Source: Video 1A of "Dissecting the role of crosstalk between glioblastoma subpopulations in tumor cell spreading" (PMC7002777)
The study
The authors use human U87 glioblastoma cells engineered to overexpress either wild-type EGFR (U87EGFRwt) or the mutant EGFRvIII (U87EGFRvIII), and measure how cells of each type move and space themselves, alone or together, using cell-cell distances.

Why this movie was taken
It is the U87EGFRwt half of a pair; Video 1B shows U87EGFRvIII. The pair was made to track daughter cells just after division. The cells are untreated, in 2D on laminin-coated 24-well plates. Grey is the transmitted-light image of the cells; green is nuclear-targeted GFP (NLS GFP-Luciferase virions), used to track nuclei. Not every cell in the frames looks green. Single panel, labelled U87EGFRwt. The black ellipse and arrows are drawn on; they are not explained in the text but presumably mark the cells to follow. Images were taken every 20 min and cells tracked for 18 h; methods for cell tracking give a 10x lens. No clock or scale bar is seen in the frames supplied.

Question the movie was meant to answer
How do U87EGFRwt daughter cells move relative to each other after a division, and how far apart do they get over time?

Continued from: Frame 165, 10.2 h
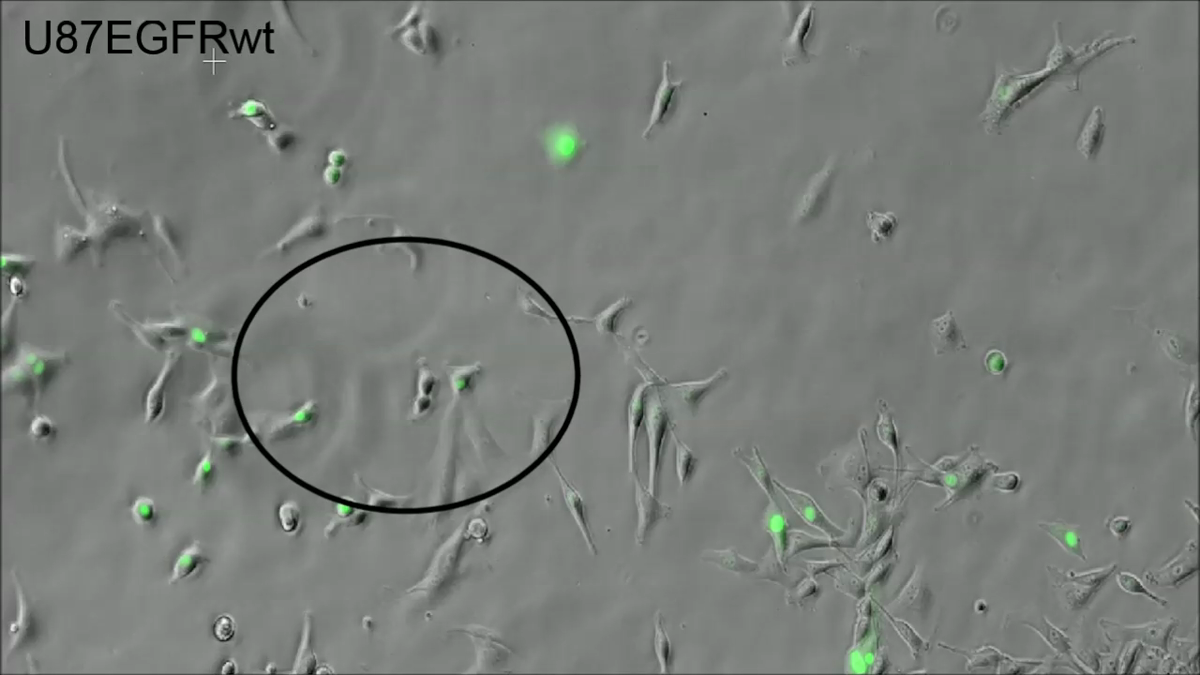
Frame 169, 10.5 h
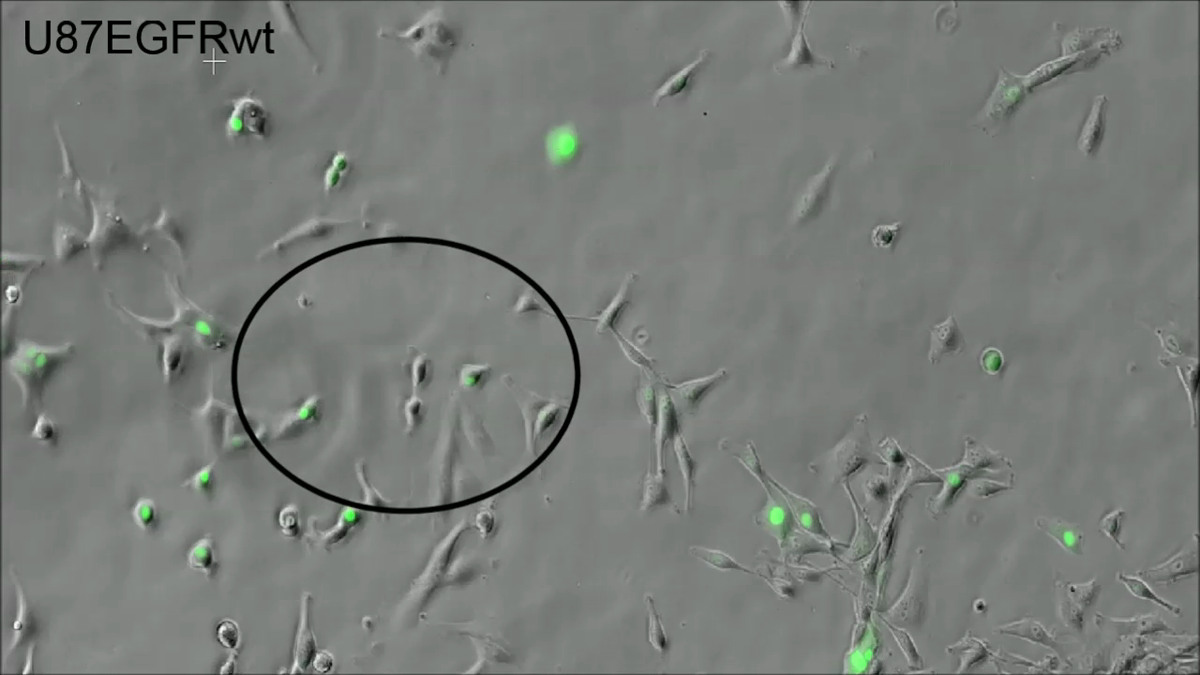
The tracked sisters are now pulling apart: their centres are about twice as far from each other as before, and the broad contact between them has narrowed to a thin strand. Both have tapered along the line joining them, so each is probably gaining traction on laminin in opposite directions, making this the first separation beyond what division itself gave them. The strand could be a stretched midbody bridge or a trailing process, and it shows that they have not clearly let go. Their GFP-positive neighbour has also edged away and become more compact. The unlabelled daughters below the ellipse are already farther apart, at roughly two and a half round-cell diameters, with no visible strand between them.

The GFP-positive daughters above the ellipse remain touching, but the lower one has grown a pointed end, an early sign of respreading. The round GFP-positive cell right of the ellipse still has diffuse signal and no furrow.

Beside the several-armed cell, the long spindle has shortened its process and drawn its body up against it, consistent with myosin-driven contraction pulling the cell toward an anchored front. The GFP-positive cell toward the lower left has rounded again, but its signal remains compact, which favours retraction over mitotic entry.

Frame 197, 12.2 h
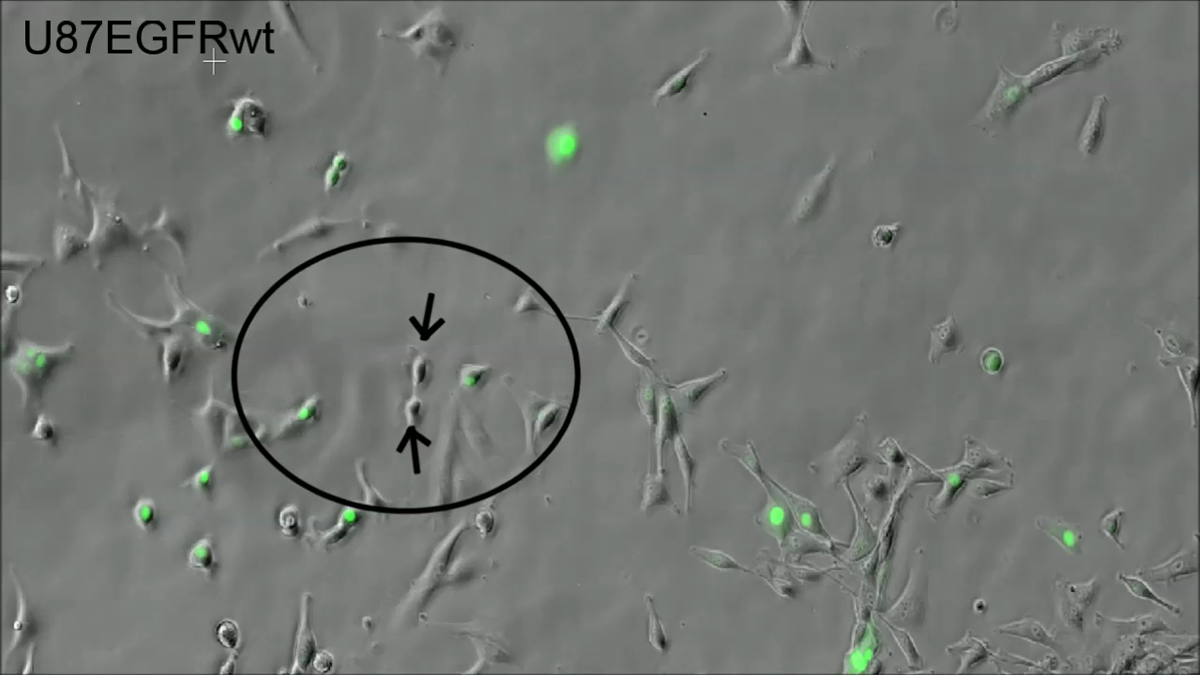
The cells did not visibly change over this interval. The sisters are still two tapered bodies joined by a thin strand, no farther apart than at 10.5 h, so they have neither completed their separation nor been drawn back together. The drawn arrows now point to one each, which supports treating these two as the daughters to follow.

The newly divided GFP-positive pair still touches, with its lower cell's pointed end unchanged, and the rounded GFP-positive cell toward the lower left remains single. Even the fine thread crossing the ellipse's right edge has not shifted, so this is most likely another held exposure. It cannot show whether the strand between the sisters is a tether that resists their pulling, a midbody bridge awaiting abscission or a trailing process about to retract. The next distinct exposure should help: recoil of the strand with further spacing would favour release, while re-approach would favour a tether still under tension.

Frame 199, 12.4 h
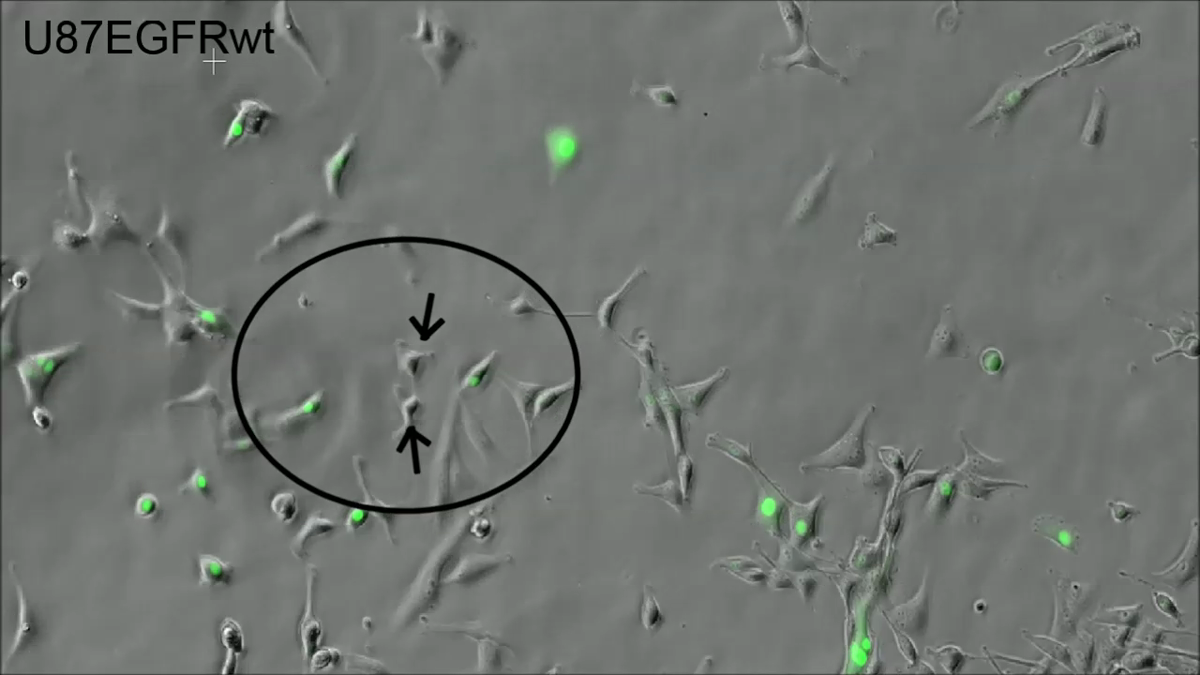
The tracked sisters have taken a firmer grip on the laminin but moved only slightly farther apart, their centres about 15% more widely spaced than at 12.2 h. The upper one has flattened into an angular cell with several short corners, and the lower one has put out a thin process to the side of the gap and another at its far end. The strand still joins them, now fainter and thinner, so they have not let go; it is probably being stretched rather than recoiling. Actin-driven spreading is outpacing net migration.

Their GFP-positive neighbour has lengthened into a spindle. The newly divided GFP-positive pair now looks like one tapered body, with the reporter elongated along it. The daughters may have respread closely overlapped, or the furrow may have regressed to leave one binucleate cell.

The unlabelled daughters below the ellipse are now about three round-cell diameters apart. Right of the ellipse, the curved spindle keeps its taut thread to the small cell inside the ellipse and still reaches its cluster through a thin process. The round GFP-positive cell farther out stays diffuse and undivided for a third distinct exposure, so its mitosis is probably delayed compared with the oval cell's.

Toward the lower left, the rounded GFP-positive cells stay single with compact nuclear signal, arguing against mitosis there.

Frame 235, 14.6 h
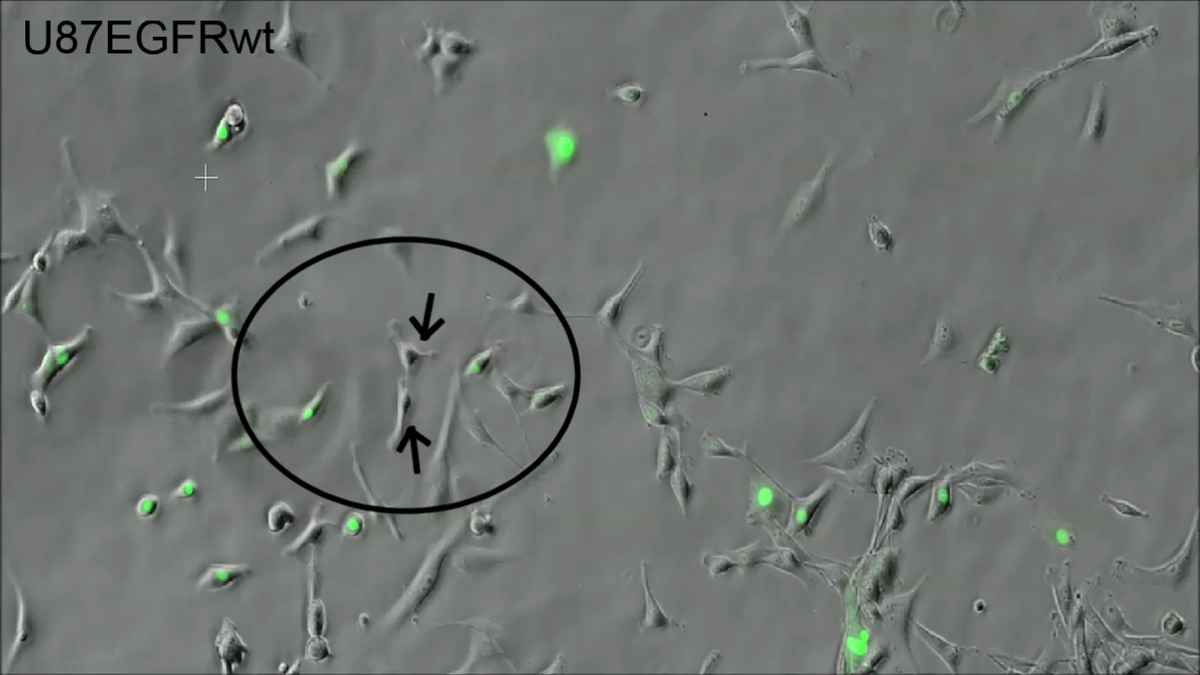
The tracked sisters are now polarising more than separating. The lower one has stretched from a compact body into a narrow spindle, one tip beside the strand and the other reaching away. The upper one has raised a long process away from the pair and kept a short side arm. Their centres are only about a tenth farther apart, so integrin grip and actin-driven extension have progressed without much net migration. The strand still runs from the upper sister's lower corner to the lower sister, the same connection carried through from the first separation, so either an intercellular bridge or a trailing process could account for it.

In the open area right of the ellipse, the round GFP-positive cell has thrown out an irregular, knobbly mass beside a smaller smooth body, with weak GFP across both. After a long spell round with dispersed reporter, this looks more like violent blebbing during a failing mitosis, or early death, than an even cytokinesis.

Above the ellipse, the GFP-positive pair still shares one outline, but its reporter has resolved into two adjacent spots, as expected for two re-formed nuclei.

Toward the lower left, one compact GFP-positive cell has flattened into a spindle, again favouring temporary retraction over mitosis there. These changes appear in a single step after a still stretch, so their true pace is unknown.

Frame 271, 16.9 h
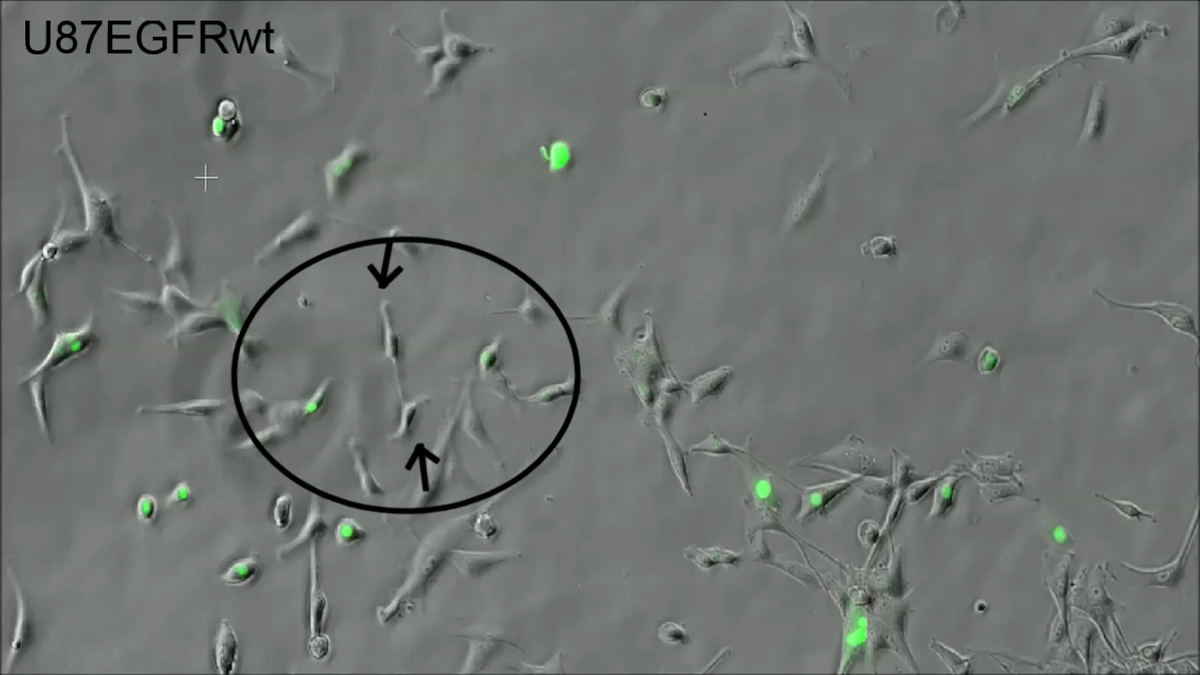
The tracked sisters have made their clearest separation so far: their bodies are about one and a half times as far apart as at 14.6 h, because the upper one has moved away and the lower one has shifted slightly the other way. The upper sister has withdrawn its side arm and become a narrow spindle, with a long process pointing away from its partner. The lower sister has lost its spindle form and drawn into a short-armed body. A thin, straight strand still spans the gap, so the contact stretched rather than broke. It may be the upper cell's tail or a drawn-out intercellular bridge; in fibroblasts, traction from migrating daughters can stretch such a bridge until it ruptures (PMC5823655). Front adhesions pulling on laminin while the rear lags would explain the shape. The move came in one step between stills, so no speed can be inferred.

Right of the ellipse, the blebbing GFP-positive cell has drawn back into one round body with its signal partly regathered, so it has not divided.

At the ellipse's left edge, the several-armed GFP-positive cell has lost its compact nuclear signal without rounding; the reporter is now dim and fan-shaped. A leaky or distorted nucleus is possible, but loss of focus cannot be excluded.

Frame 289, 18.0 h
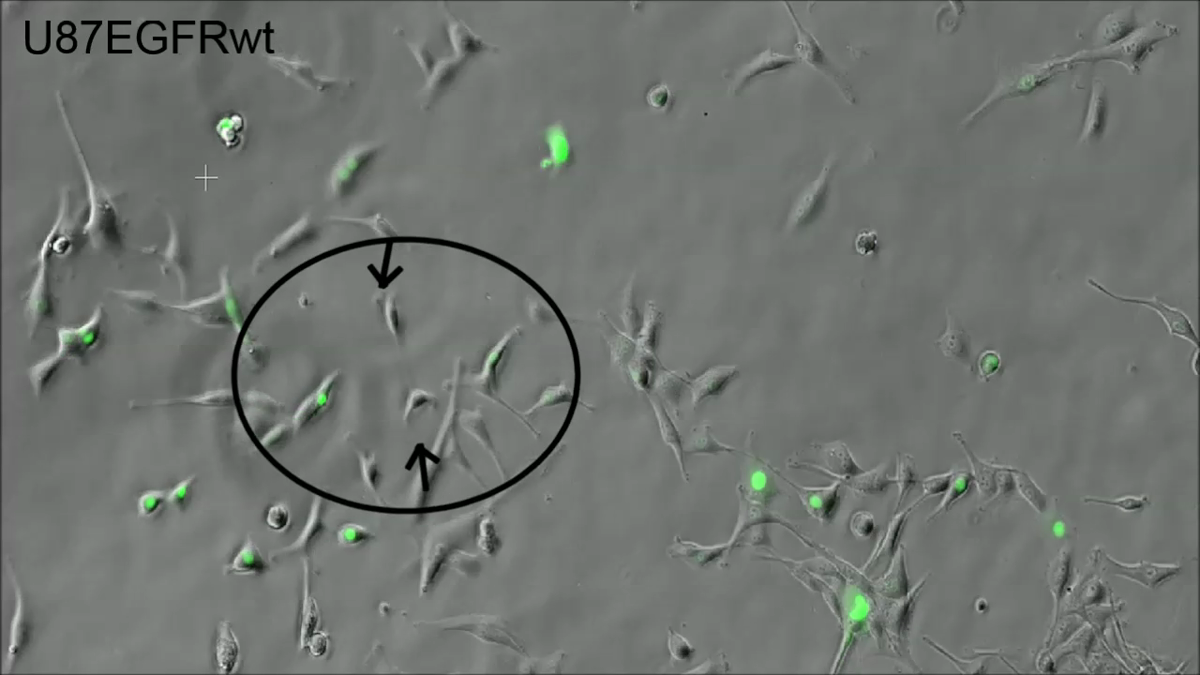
The tracked sisters have let go of each other: the strand between them is gone and open laminin lies in the gap. The upper cell's body has moved into the space its long process occupied, and only a short tail remains at its lower end. That is the expected sequence if front adhesions hold while myosin pulls the body forward and the rear gives way. Detachment of a retraction fibre and traction-driven rupture of an intercellular bridge would both look like this, and the strand's breaking point was not seen.

Separation has grown only slightly, because the lower sister, now a short arched cell, has shifted the same way. They reach the end of the labelled 18 h as separate neighbours about four round-cell diameters apart, so release and dispersal are distinct steps. Whether EGFR sets that spacing cannot be told here.

Their GFP-positive neighbour has stretched into a spindle with a narrower nucleus. The GFP-positive cell at the ellipse's left edge is again elongated with a more concentrated signal. Above the ellipse to the left, a rounded GFP-positive cell and its partner are now a lobed clump with patchy signal, probably blebbing death.

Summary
U87EGFRwt cells on laminin alternate between gripping the surface to crawl and rounding up to divide. When attached, they probably use integrin adhesions, actin protrusion and myosin contraction, as other glioblastoma cells do. The tracked mother stayed round until it was replaced by two touching sisters, seen at 4.6 h. The upper sister flattened at 4.8 h but by 6.8 h had drawn in to a narrow body with short projections. By 10.5 h the two tapered bodies were joined only by a thin strand. They spread and polarised at 12.4–14.6 h and moved clearly apart by 16.9 h with the strand still spanning the gap; it was gone at 18.0 h. Elsewhere, a GFP-positive cell dispersed its nuclear reporter, as expected at envelope breakdown, and had divided by 8.8 h; an unlabelled cell below the ellipse had probably divided by 6.8 h; other cells rounded and respread without dividing. The film holds only eleven distinct exposures. If they are consecutive 20-min images they span little over three hours; if spread over 18 h they are nearly two hours apart. The order of events is therefore firmer than the labelled times.

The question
The movie answers this partly. The sisters first remain touching, then stretch apart while joined by a strand, and finally let go. Their centres are about one round-cell diameter apart at 4.8–8.8 h, nearly two at 10.5–12.2 h, a little over two at 12.4–14.6 h, three and a half at 16.9 h and roughly four at 18.0 h. The largest gain comes between 14.6 and 16.9 h. In the companion EGFRvIII movie, the marked sisters were already spread in the exposure after they appeared as two spheres, about three mother diameters apart one exposure later, and about thirteen at the end. That fits stronger dispersal of EGFRvIII sisters, but exposure spacing probably differs between the films and each marks one pair. The probable second wild-type pair here also separated in fewer exposures than the tracked one, so pairs vary. Without a scale or EGFR inhibition, neither micrometres nor the receptor's role can be given.

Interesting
1. Separation is one-sided. Between 12.2 and 18.0 h the upper sister moved nearly three round-cell diameters, while the lower changed shape but ended less than half a diameter from its starting place. Unequal adhesion or polarity could explain this, or the crowding below. I am confident of the asymmetry, not its cause. Many pairs should be tracked with a focal-adhesion marker, on sparse and crowded laminin.

2. The sisters' strand is continuous from 10.5 to 16.9 h, whereas the GFP-positive pair born by 8.8 h comes to share one outline containing two reporter spots. The first may be a bridge that traction finally breaks; the second a binucleate cell after furrow regression, or two overlapping daughters. I have low confidence in each cause. A membrane dye and a midbody marker, imaged at higher magnification, would decide.

3. Right of the ellipse, a GFP-positive cell rounds and disperses its reporter by 8.8 h, stays so for three distinct exposures against two for the cell that divided, then blebs at 14.6 h and is one round body again by 16.9 h. Delayed mitosis ending in death or failed division is likely. I am moderately sure it did not divide, not why. Chromatin and caspase reporters would distinguish them.

